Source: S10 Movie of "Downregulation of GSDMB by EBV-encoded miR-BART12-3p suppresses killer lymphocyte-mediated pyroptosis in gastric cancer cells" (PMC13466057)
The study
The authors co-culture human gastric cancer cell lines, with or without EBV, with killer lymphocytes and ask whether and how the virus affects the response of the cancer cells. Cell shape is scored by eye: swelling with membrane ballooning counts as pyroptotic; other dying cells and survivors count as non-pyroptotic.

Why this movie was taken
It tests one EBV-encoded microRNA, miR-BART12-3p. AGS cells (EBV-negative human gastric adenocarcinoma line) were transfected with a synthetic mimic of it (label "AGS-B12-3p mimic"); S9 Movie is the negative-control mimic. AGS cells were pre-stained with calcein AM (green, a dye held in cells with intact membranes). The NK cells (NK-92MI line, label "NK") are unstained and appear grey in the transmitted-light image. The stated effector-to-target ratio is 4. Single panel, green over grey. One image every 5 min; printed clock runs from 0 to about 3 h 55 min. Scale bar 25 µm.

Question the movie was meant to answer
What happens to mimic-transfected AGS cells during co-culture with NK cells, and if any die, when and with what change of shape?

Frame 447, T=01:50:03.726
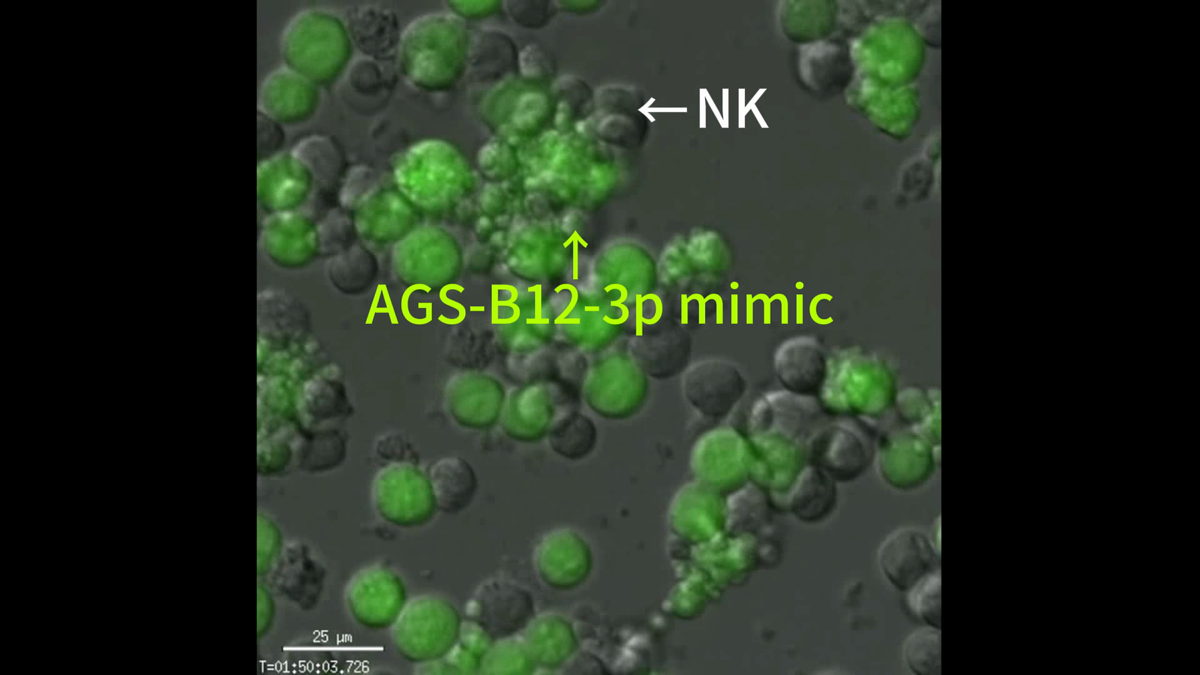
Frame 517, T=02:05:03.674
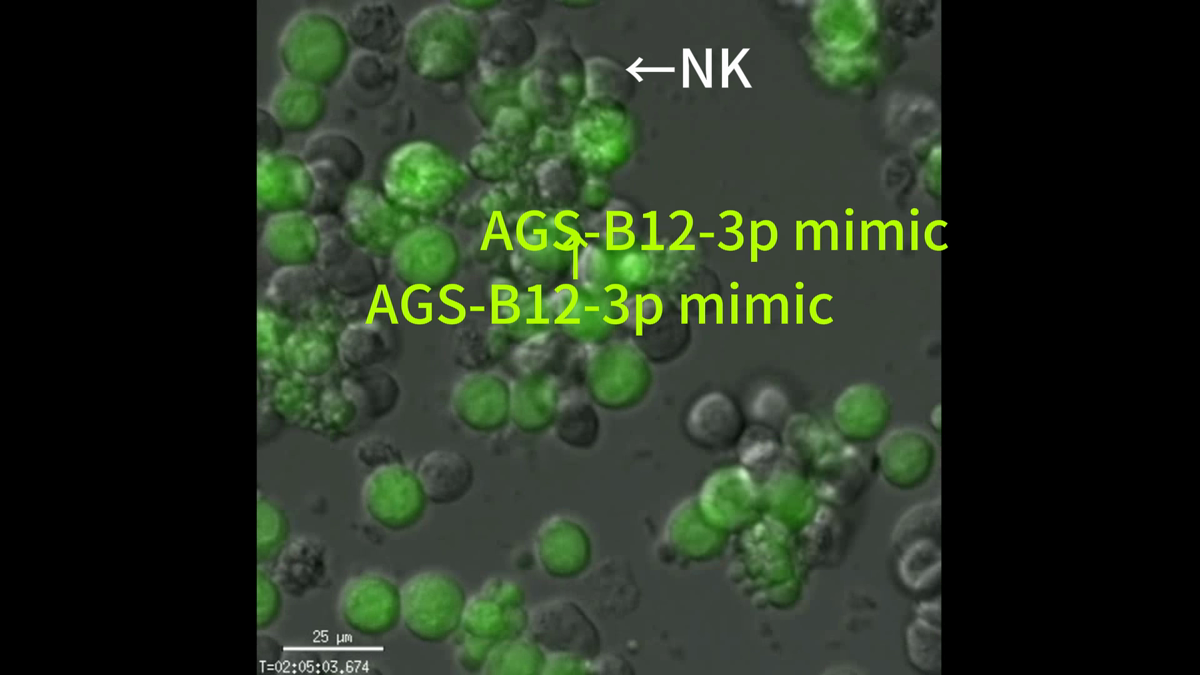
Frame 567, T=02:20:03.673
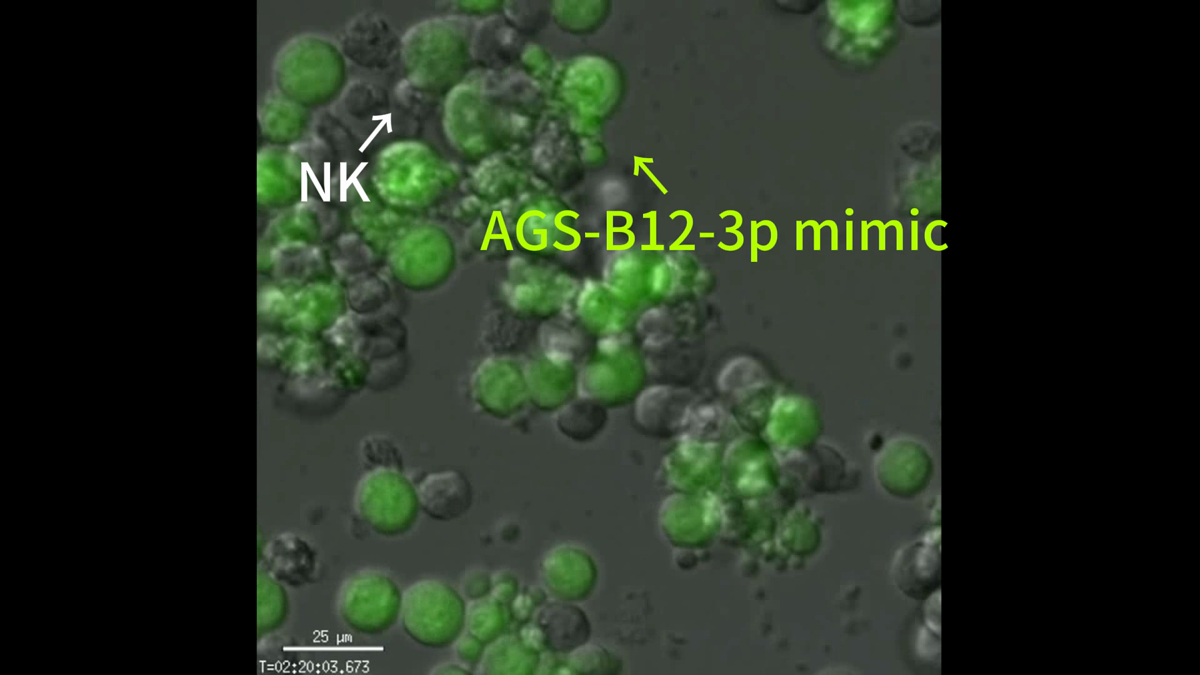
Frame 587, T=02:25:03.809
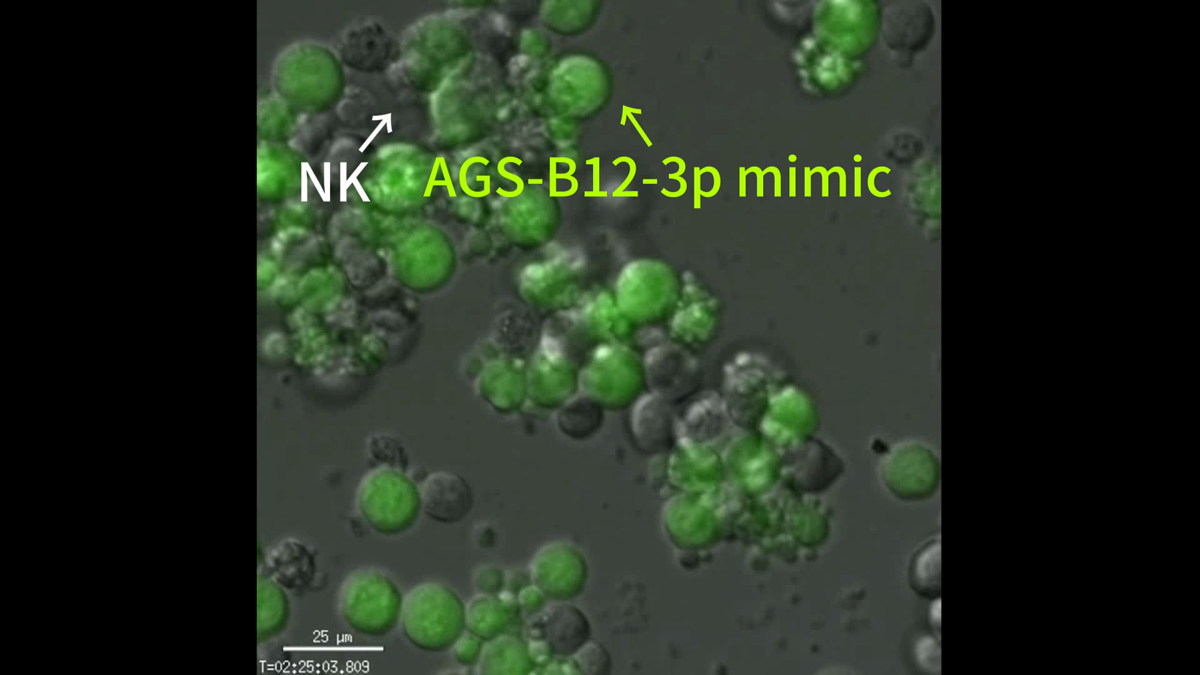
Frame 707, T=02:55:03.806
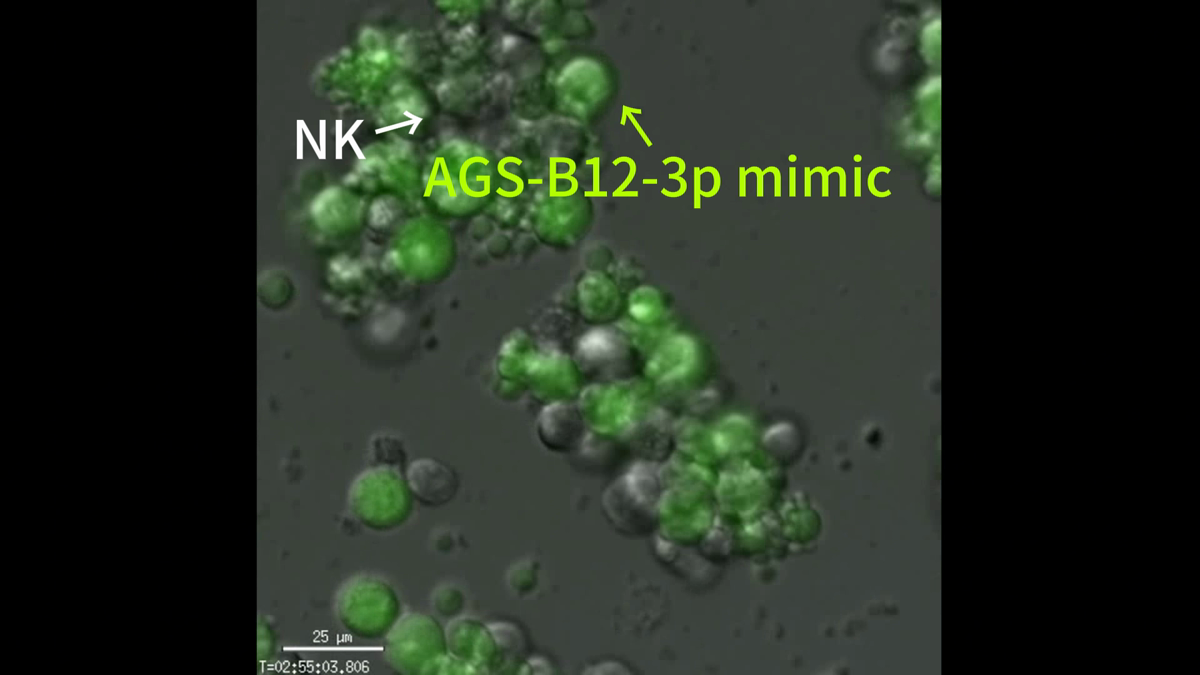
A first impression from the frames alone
A lobed dying cell returns to a smooth, calcein-filled sphere for about an hour. Seen: the cell is a loose set of lobes at 100-110 min, bulges on one side at 115-120 min, is a compact granular ball at 125 min, and is a smooth bright sphere of about 15 µm from about 140 to 185 min. The first dying cell also re-compacts into a ball, but stays granular. Inference: blebs may retract into one remnant, lobes may coalesce, or one bleb may grow into a sealed balloon. The last would be a delayed hybrid of apoptosis and pyroptosis that a by-eye score could place in either class. Recovery is less likely but not excluded.

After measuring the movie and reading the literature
A blebbed cancer cell may round up again
In one film, one of four cancer cells followed after killer-cell attack broke into lobes and was then followed, probably as the same cell, by a smaller dye-filled ball with a clear outer side and a granular inner side that lasted about an hour.

Two limits come first. The movie cannot prove that the sphere is the same cell, and it has no caspase, gasdermin or dye-entry marker, so the mechanism is untested. The sequence was seen in 1 of 4 dying AGS cells followed in S10 and clearly in 0 of 5 other movies, where crowding makes absence weak evidence.

Seen: the labelled AGS cell is smooth and about 20 µm wide until 85 min, roughens at 90 min and is a loose set of lobes at 95-110 min. A smooth bulge about 9-10 µm wide appears at 115-120 min, a compact granular ball at 125 min, a ball with a clear rim at 130-135 min, and a sphere of about 15-16 µm from 140 min. It is lost or out of focus at 190 min. It is only half smooth: outward texture falls from 9.1 to 5-7, yet mostly stays above intact neighbours (3.4-5.2) and returns to 8.1 at 180 min; the inward half stays at 8-12, as in a granular dying cell. The ball holds about 60% of the bleach-corrected calcein in about half the volume (inference).

I favour re-gathering into one remnant with a clearer cap (about 55%). The first dying cell also re-gathers, but stays granular; two other cells do not re-gather. The main rival (about 30%) is an intact neighbour turned into view. For it: the ball jumps about 40 px in one interval, its green equals that of an intact neighbour, cluster green rises 598 to 665 at that time, and another cluster in this film shows exactly this confusion. Against it: the ball starts granular, and the rise is well short of one cell (about 230). Neither is decisive. A single inflated balloon is less likely, since balloons in S1 and S9 are dim and homogeneous. Recovery is unlikely.

The paper does not describe the sequence, but Fig 6D uses this movie at about 145-150 min, with the sphere present and unarrowed beside fragments marked non-pyroptotic. Methods score ballooning as pyroptotic and blebbing or survival as non-pyroptotic; how this cell was scored is unknown.

Blebbing followed by ballooning in apoptotic cells is already shown by time-lapse (PMC5216131), and secondary necrosis need not require GSDME (PMC12697764). What is left is one uncertainly tracked example of a known kind of late cell death, so it scores low.

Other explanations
(1) A different, intact AGS cell turned into view, about 30%. For: the cluster turns between images; green equal to intact neighbour D; small rise in cluster green at 120-130 min; in the right cluster a separate intact cell emerges beside a granular one and mimics recovery. Against: the ball starts granular and clears over about 15 min; local green at 100 min is 467, about what the bleached target alone predicts (about 470); the cluster rise (67, falling again by 140 min) is well below one cell (about 230), though drift, text masking and dye loss weaken this budget. (2) One bleb inflated into a balloon forming the whole sphere (gasdermin-type, delayed hybrid), about 10%. For: the bulge at 115-120 min. Against: a granular ball follows it; dye is not diluted; balloons in S1 and S9 look dim and homogeneous. (3) Focus alone, about 3%: edge is sharp at 140-170 min with adjacent granules resolved; focus does spoil 180-190 min. (4) Recovery, about 2%: no spreading, residual granularity, dimming.

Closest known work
Nearest opened: PMC5216131 (passages read), Rogers 2017: time-lapse of etoposide-treated macrophages that bleb, then swell and balloon; without DFNA5/GSDME they bleb and break into small bodies. Same: blebbing first, rounded form later. Different: drug or virus trigger, macrophages and 293T, markers and knockouts. Left as new: only a possible re-gathering of lobes into a ball smaller than the original cell, after NK attack, in one uncertainly tracked cell. PMC12697764 (opened for keywords, abstract and introduction passages): secondary necrosis can occur without GSDME, so GSDME should not be presumed. Search openings only, not opened: PMC6288192, PMC8720079, PMC12401683, PMC5655817 (anastasis), PMC8323222 (NK apoptotic versus necrotic killing).

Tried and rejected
Automatic circle fitting wandered and was replaced by hand-placed circles, one of which (145 min) was off target. A search for a second lobes-to-sphere case in S10 failed: the right-cluster candidate was two separate cells, and the upper-right pair was an intact cell with a neighbour that stayed granular. An NK cell over green debris was rejected because the ball is brightly green. Saturation was rejected. Rupture at 190 min cannot be claimed because focus changes.

